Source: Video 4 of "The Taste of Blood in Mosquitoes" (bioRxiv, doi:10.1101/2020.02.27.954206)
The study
The authors ask how female Aedes aegypti mosquitoes recognise blood and tell it from nectar. They study the sensory neurons of the stylet, the needle-like feeding tube that pierces skin, using behaviour, anatomy, gene expression and calcium imaging.

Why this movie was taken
It is part of the first calcium imaging of the stylet with whole blood. A stylet cut from an adult female (Brp>dTomato-T2A-GCaMP6s, a pan-neuronal driver) lies flat in water, proximal end left, tip right. Widefield GCaMP6s fluorescence (brighter when calcium rises) is shown in false colour; the bar runs from 100 (dark) to 2600 (bright), arbitrary units. A BioPen microfluidic device delivers sheep blood, or water as control, to the tip only, because blood is opaque. Both liquids contain a trace of fluorescein to show the delivery zone, so glow at the tip can be dye. In the methods each stimulus is on for 20 s with 60 s recovery, at about 2 frames per second; playback speed is not stated. Scale bar 25 µm.

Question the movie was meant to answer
Does calcium in stylet neurons change when blood or water reaches the tip, in which cells, and how do repeated presentations compare?

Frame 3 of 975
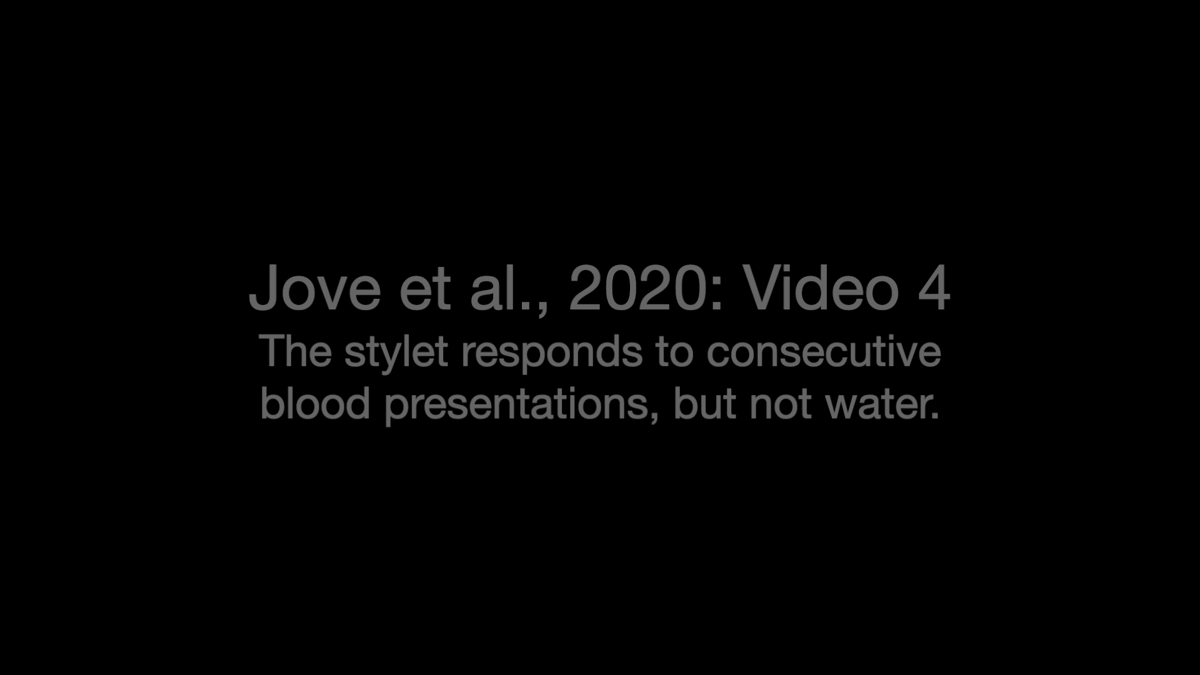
The female *Aedes aegypti* stylet is a sense organ as well as a feeding needle: it pierces skin, and its neurons can sample fluid at the tip before and during a blood meal. From other work, insect taste neurons are bipolar. Each sends a dendrite to a sensillum pore, where receptors meet dissolved chemicals, and an axon toward the brain. When ligands open cation channels, the cell depolarises and calcium rises, partly through voltage-gated channels. Blood offers several candidate cues together, including glucose, salt, bicarbonate and ATP.

Here the pan-neuronal driver should put GCaMP6s in chemosensory and any mechanosensory neurons alike, so the reporter does not by itself identify a cell's type. Because the stylet is cut from the head, any response must arise in the periphery, without feedback from the brain. Water tests whether flow or touch is enough to excite the cells, and repeated blood tests whether the same cells recover and respond again. Signal in somata away from the tip will be more convincing than tip glow, which may be fluorescein.

The neurons' state is still unknown: this frame is only a title card, stating the authors' conclusion that the stylet responds to consecutive blood presentations but not water. Resting calcium has yet to be seen.

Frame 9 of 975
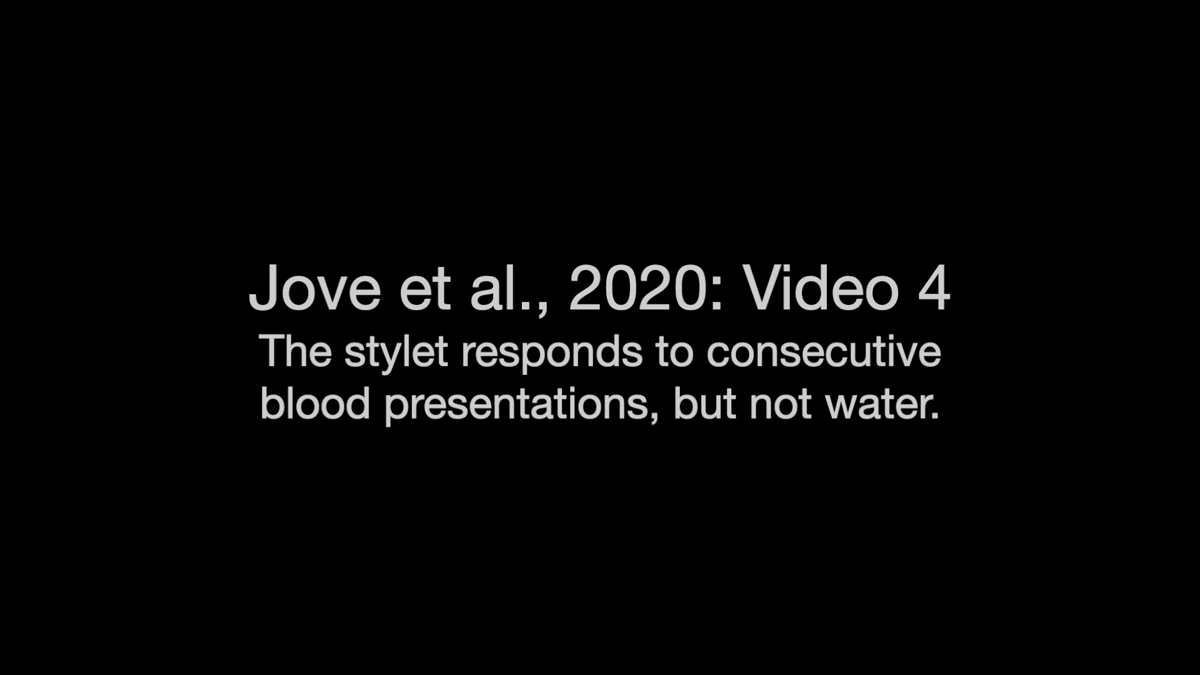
The stylet neurons have not yet come into view, so this interval says nothing about their calcium: only the title card fades in, and its brightening is not GCaMP6s signal. The claim that the stylet responds to repeated blood but not to water remains the authors' conclusion, still to be tested against the recording.

When the tissue appears, the first thing to judge will be the resting state. GCaMP6s glows weakly even at low calcium, so unstimulated somata may be faintly visible, and a cell that starts bright could be spontaneously active, rich in reporter, or damaged by the cut that severed its axon. Each cell is therefore best compared with its own baseline. GCaMP6s also decays slowly, over a second or more in other neurons, so a signal that outlasts the stimulus would not by itself prove continued firing.

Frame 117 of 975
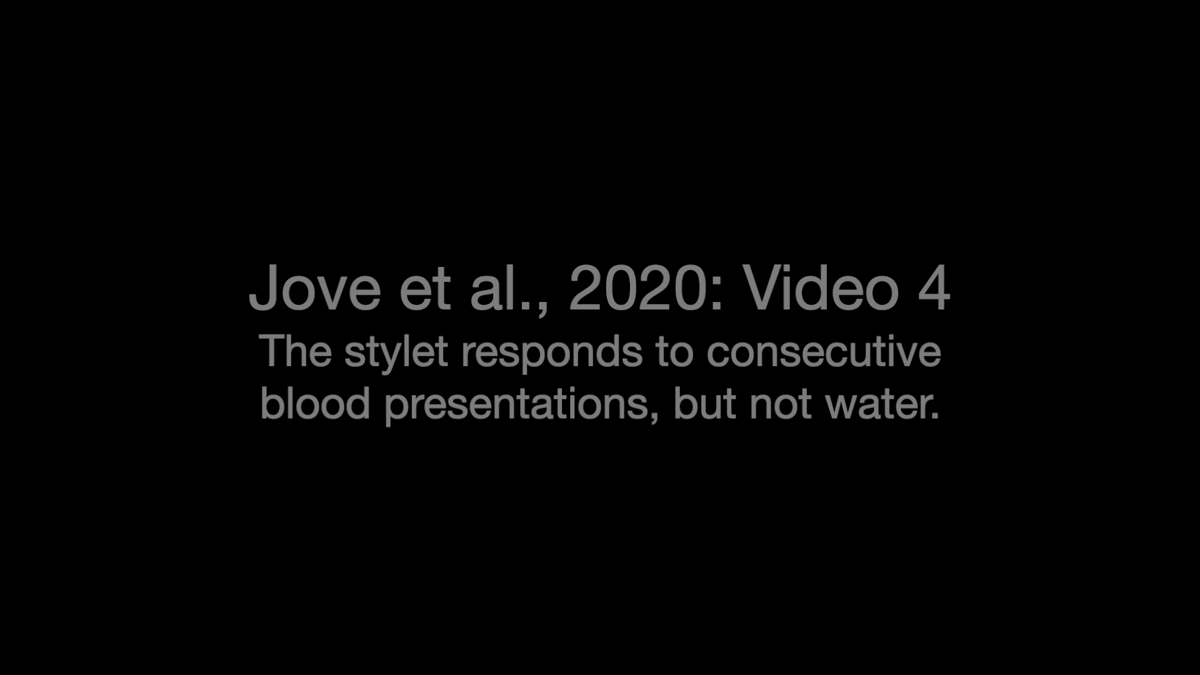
The stylet neurons are still out of view, so nothing can yet be said about their calcium. Only the title card is present, now fading out.

One point about the stimulus will matter once the tissue appears. The stylet already lies in water, so a water pulse mainly adds flow and dye while leaving the chemistry at the sensillum pores almost unchanged. Blood instead brings a sudden rise in salt and osmolarity along with its sugars and other solutes. Neurons that respond to blood but not water would therefore argue against simple sensitivity to flow, but would not show which component excites them. Salt-sensing or osmosensitive cells could respond as well as cells tuned to a blood-specific mixture, and blood's greater viscosity could also load a mechanosensory cell differently.

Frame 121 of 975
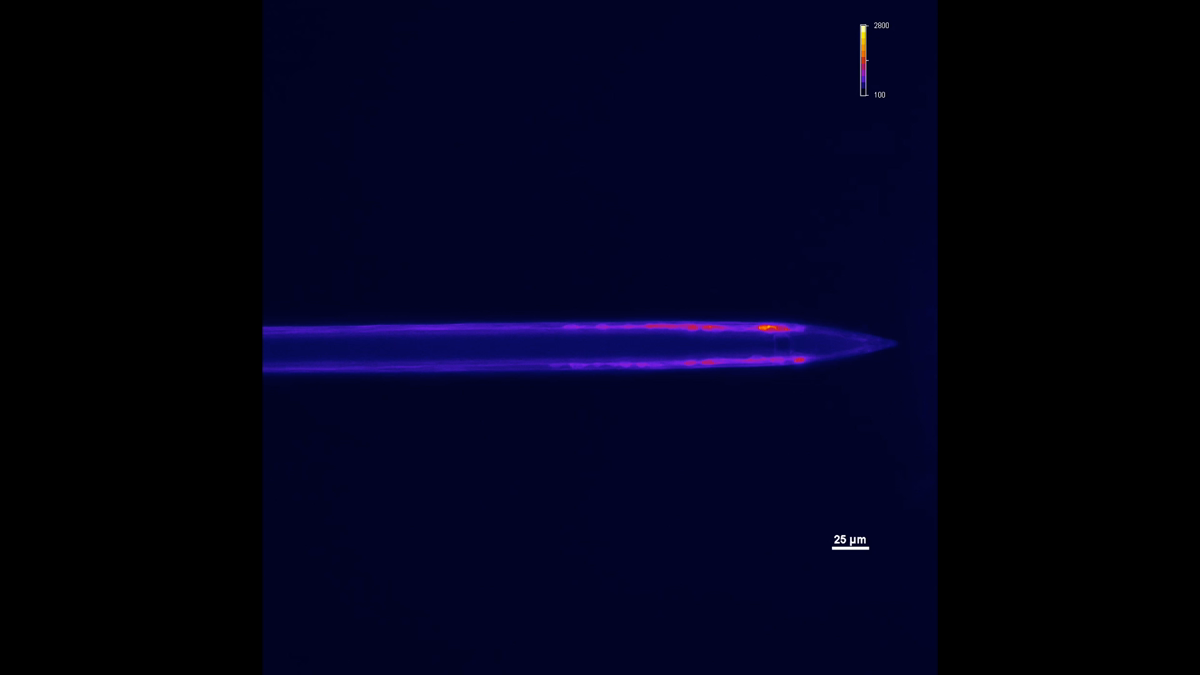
The stylet neurons now come into view, apparently at rest: no dye plume surrounds the tip and no soma stands at the top of the scale. The opening tissue frames are one held image, so they give a first picture of resting calcium but say nothing yet about its steadiness.

The neurons lie in two rows, one in each side wall, with bead-like somata from roughly 65 to 235 µm behind the tip. The dark channel between them is probably the food canal, through which blood is drawn. Smooth strands running proximally are probably axon bundles. The tapered tip glows only weakly, as expected if it holds mainly thin dendrites, with some cuticle autofluorescence. This layout puts the somata behind the delivery zone, so their responses should be separable from fluorescein.

One distal soma, or tight cluster, about 90 µm behind the tip already outshines the rest. More reporter, overlapping cells or raised resting calcium could each explain that; it is not evidence of a blood response.

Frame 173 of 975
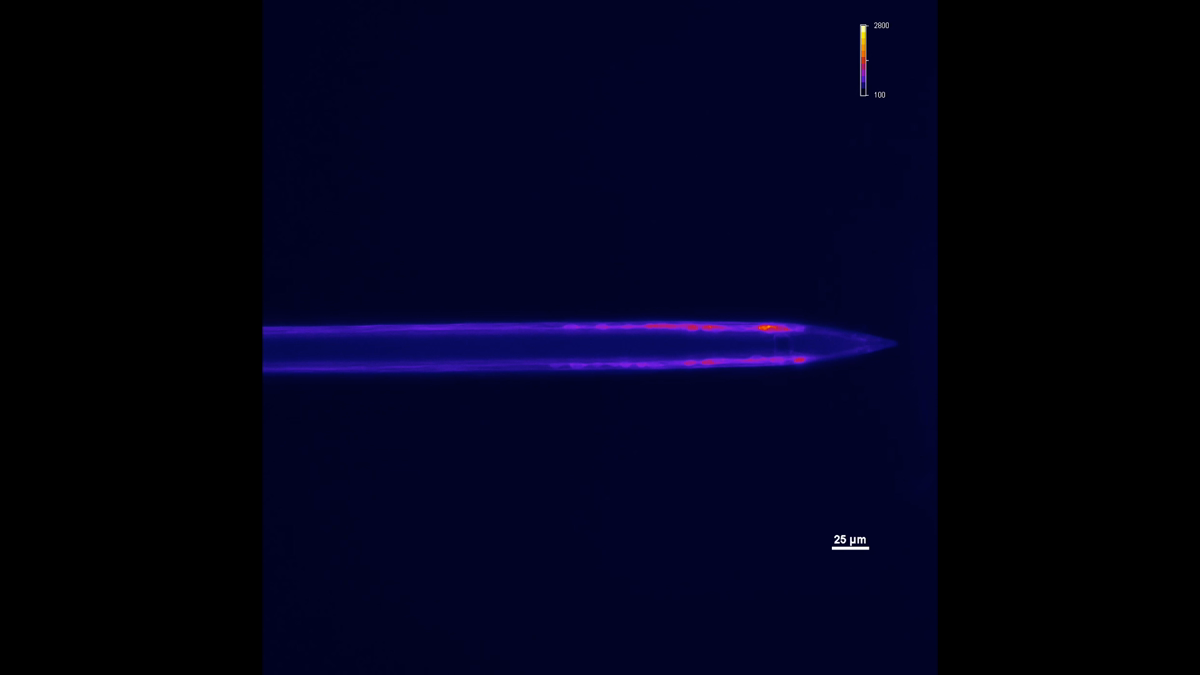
The stylet neurons remain at rest through about 20 s. Their calcium stays near baseline, with no wave along either row and no dye plume at the tip. One soma about 160 µm behind the tip, in the row of the brightest distal soma, steps up by about 3% near the end, alone among its neighbours. That is probably a small spontaneous event; strong bursting is unlikely in the visible cells, though brief or single spikes could escape a slow reporter sampled about twice a second.

The brightest distal soma or cluster keeps its place and stays well above its neighbours, but it dims by about 6%, and the other most distal somata by 3 to 4%, while most somata farther back lose 2% or less. Bleaching alone should spread more evenly among cells, so resting calcium in these distal cells is probably settling downward, perhaps after the light came on. The proximal strands, probably axons, are steady, so no calcium surge is visibly spreading from the cut end. A later rise in a soma would stand out against this quiet baseline.

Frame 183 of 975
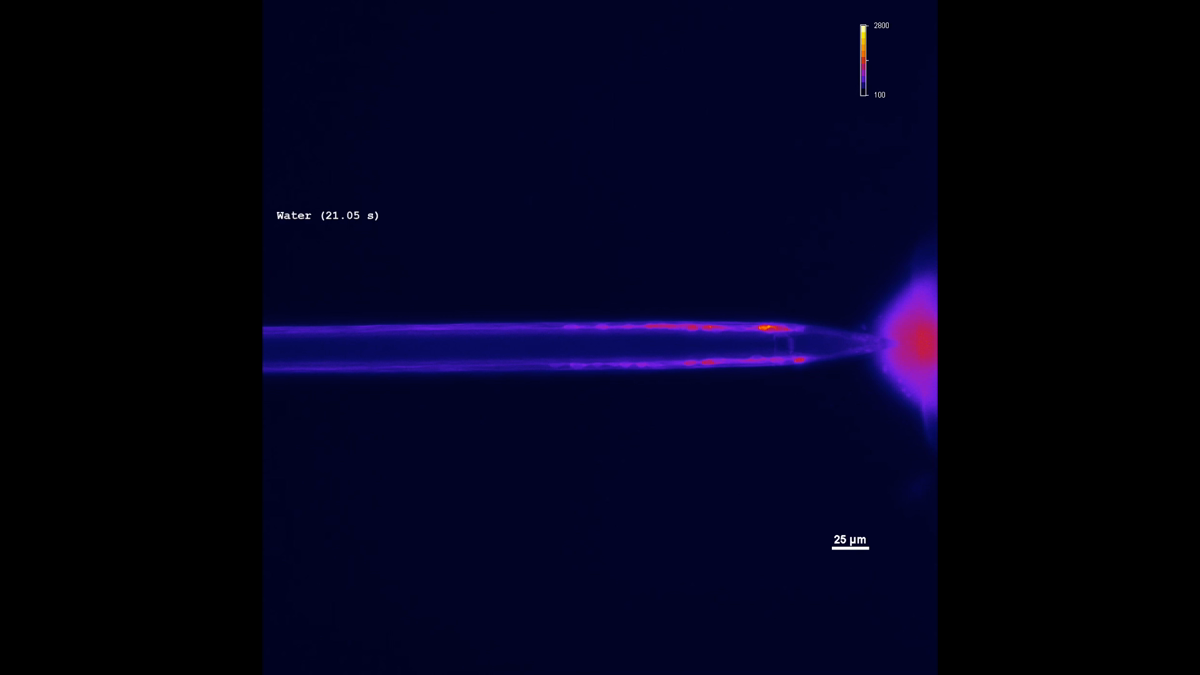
The stylet neurons show no clear calcium response to the start of the water pulse. The fluorescein plume arrives abruptly, first glowing over about 25 µm of the tip and then over about 13 µm, yet most somata in both rows and the proximal strands stay within about 2% of baseline. Three cells edge up by about 5%: the brightest distal soma, the most distal soma of the opposite row, and one about 130 µm back in that row. The third peaks after the dye is densest, so scattered dye explains it poorly; a weak reaction to flow or touch, or a tiny displacement, remains possible. Wetting, flow and touch at this strength therefore excite the cells weakly at most, although dye hides calcium in the tip itself.

The plume is brightest at onset and then dims while the water label stays on. A dye-rich first bolus or fluorescein bleaching could explain that, so the fading does not show that delivery has ended.

One edge of a box-like outline between the rows brightens at the same moment and fades with the plume. That timing suggests dye or scattered light at an interface in the canal, rather than a neuron firing. A bubble is likely: in transmitted light, another stylet from this study shows a dark-rimmed box in the same place.

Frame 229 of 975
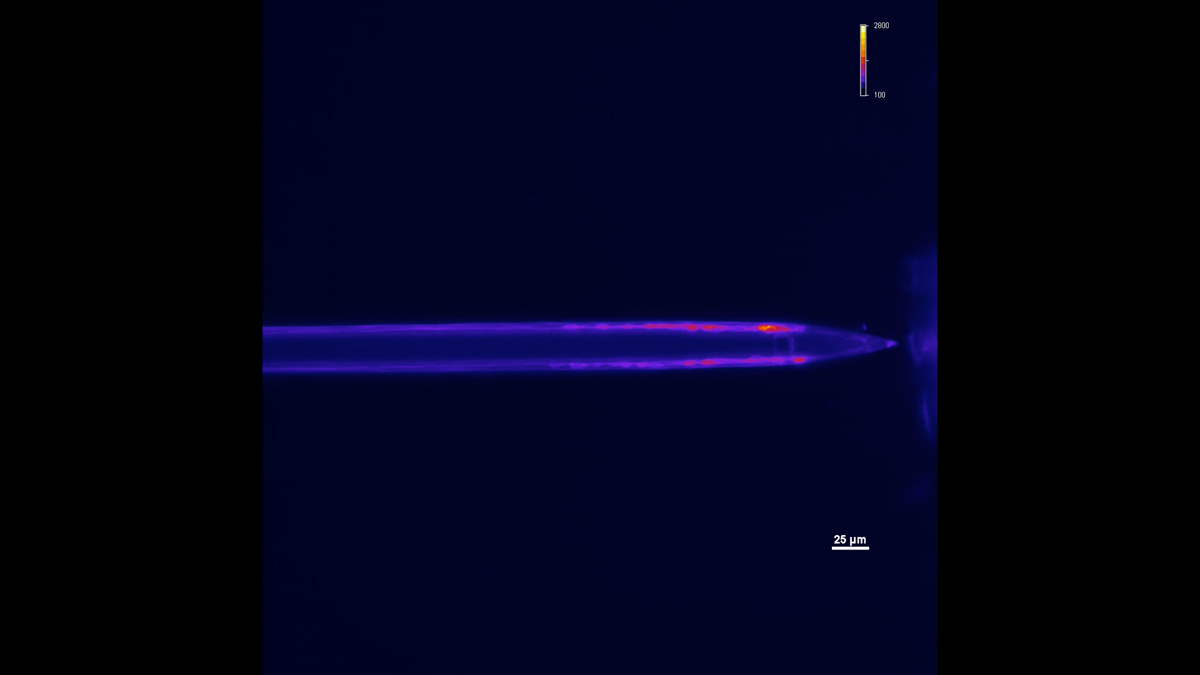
The stylet neurons show no strong response through the rest of the water pulse, which lasts about 20 s, or just after it ends. That is ample time for GCaMP6s to accumulate a slow, sustained response. The small rise in the soma about 130 µm back relaxes while water still flows; the brightest distal soma merely holds its 5% or so above the earlier baseline, and no soma flares when the flow stops. Steady flow and its removal therefore do not clearly excite these cells, although an off-response that builds later cannot yet be excluded. Nor does this rule out water-sensing cells: in *Drosophila*, some taste neurons detect low osmolarity (PMC6597239), and here such cells would already be adapted to the water bath.

The fluorescein plume strengthens during delivery and then clears abruptly, so its earlier dimming was probably uneven flow rather than bleaching. The tip re-emerges with a small bright point, perhaps residual dye or cuticle autofluorescence. The box-like edge loses about half of its extra glow with the plume and keeps the rest, as expected of a fixed interface that scatters dye light and briefly holds some dye.

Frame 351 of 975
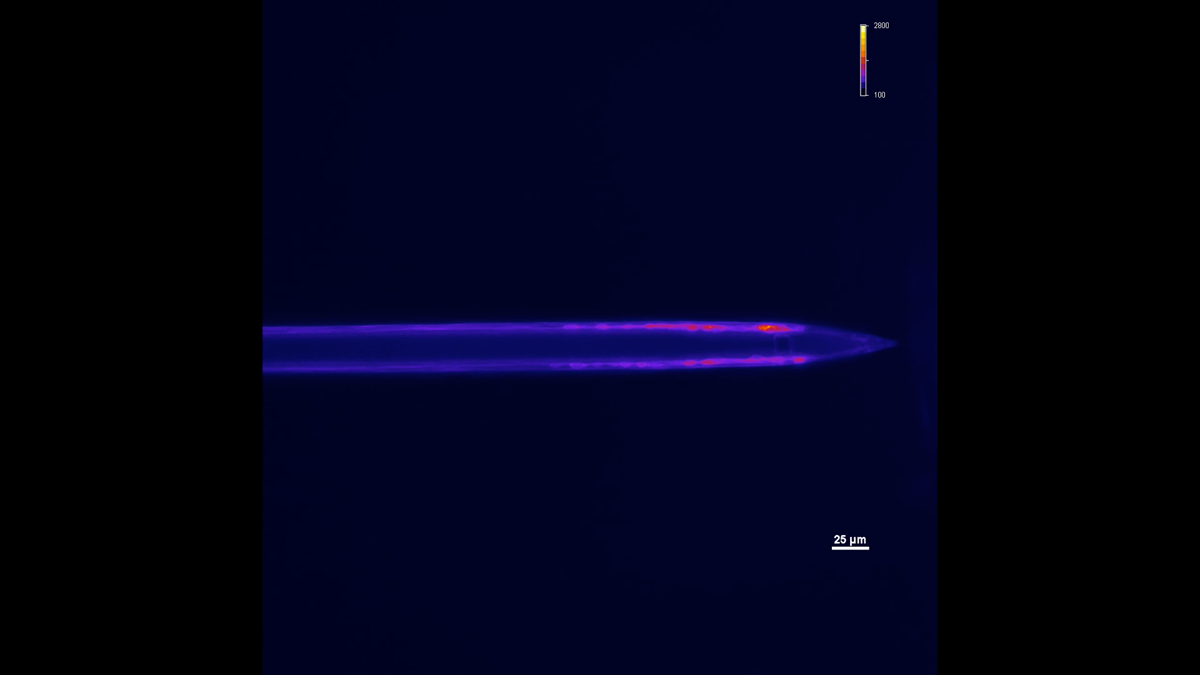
The stylet neurons stay near rest through about 48 s of recovery from water, with no delayed off-response shared among cells. The brightest distal soma or cluster drifts down by about 6%, back to its level just before water, and the most distal soma of the opposite row falls slightly more. Most other somata lose only 1 to 4%, so bleaching can account for part of this and settling calcium for the rest.

One soma about 160 µm behind the tip brightens by about 6% roughly 9 s after the water leaves and fades within several seconds. Because the same cell made a smaller step before any stimulus, this is probably spontaneous activity rather than a response to the end of flow.

The bright point at the tip fades within the first third of the interval, along with the plume remnant beyond it. It was therefore probably trapped dye rather than cuticle autofluorescence, which should have persisted. The box-like edge returns to its resting level within about 15 s, again as expected of dye held briefly at a fixed interface. The neurons thus enter the next stimulus from a quiet baseline.

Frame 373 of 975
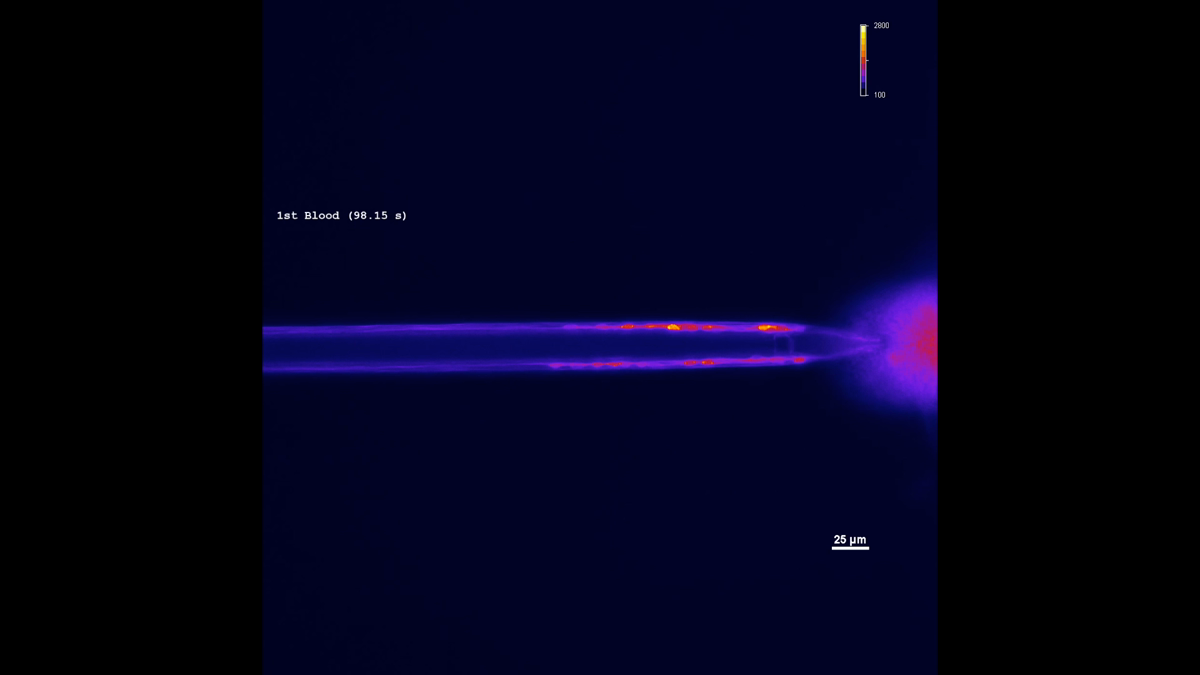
A subset of stylet neurons now responds to blood. Their calcium is still at baseline when the plume's edge reaches the tip, and within two frames, under a second at the 0.4 s per frame implied by the water and blood labels, scattered somata in both rows have brightened. The clearest lies about 150 µm behind the tip, with weaker rises in other somata of its row and in middle and proximal somata of the opposite row. Several neighbours barely change, and the brightest distal soma rises only modestly so far, so its earlier prominence did not mark it as the first strong responder.

The glow ends distal to these somata and several nearer cells change less, so spilled dye cannot explain the pattern. Probably blood solutes depolarise dendrites near the tip, and the electrical signal reaches the somata quickly and opens voltage-gated calcium channels there. Chemical excitation fits best, given the near-silence to water, but this plume spreads back about 30 µm, somewhat farther than the water plume did at onset, so a different mechanical stimulus is not excluded.

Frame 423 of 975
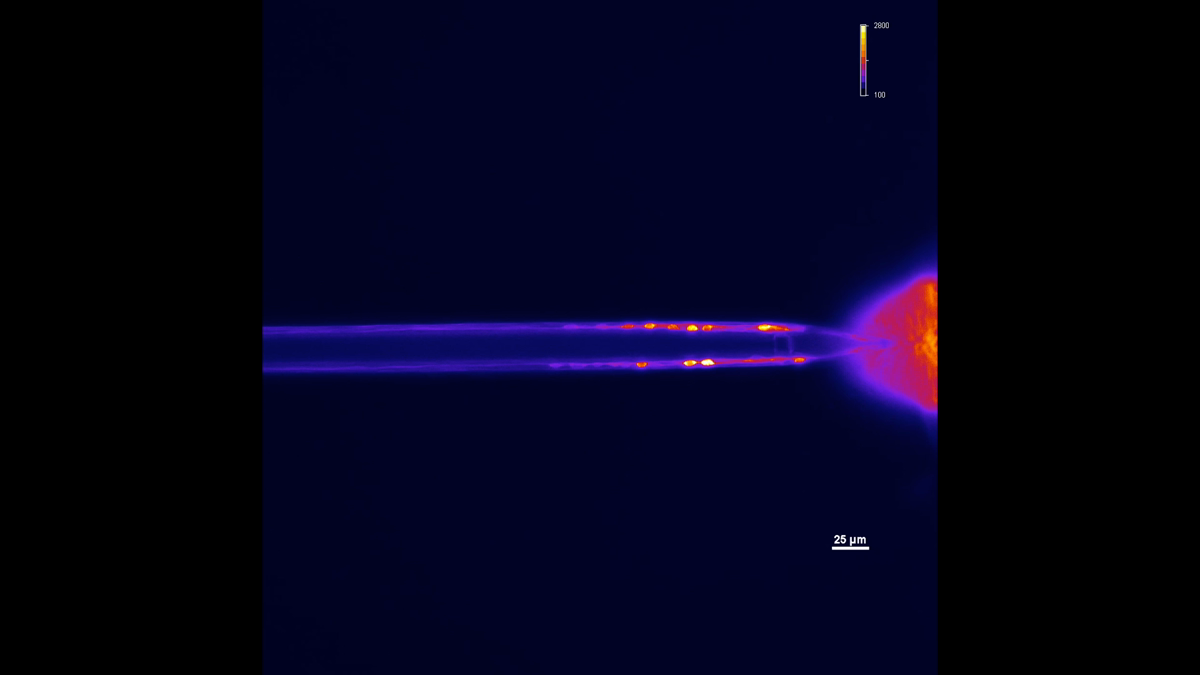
The blood response has separated into neurons that adapt, neurons that stay excited and neurons that climb slowly. Two adjacent somata about 130 to 140 µm behind the tip, in the row opposite the first clear responder, climb within about 5 to 6 s at 0.4 s per frame and then stay near the top of the scale, where display saturation could hide a slow decline. The brightest distal soma is now a strong responder too: it nears the top of the scale within about 4 s and then eases. The soma about 150 µm back peaks about 3 s after contact and loses roughly two thirds of its rise, as do proximal somata of the opposite row. A soma about 140 µm back in its row, by contrast, climbs for 10 to 15 s and stays high.

Because blood still bathes the tip, and its glow is spreading back rather than shrinking, the fading probably reflects receptor adaptation, channel inactivation or faster calcium clearance rather than loss of stimulus. The sustained cells also argue that delivery itself is persistent. A thin strand running distally from the bright pair strengthens, consistent with calcium in dendrites. Mixed kinetics suggest several neuron classes, though different sensillum exposure could contribute.

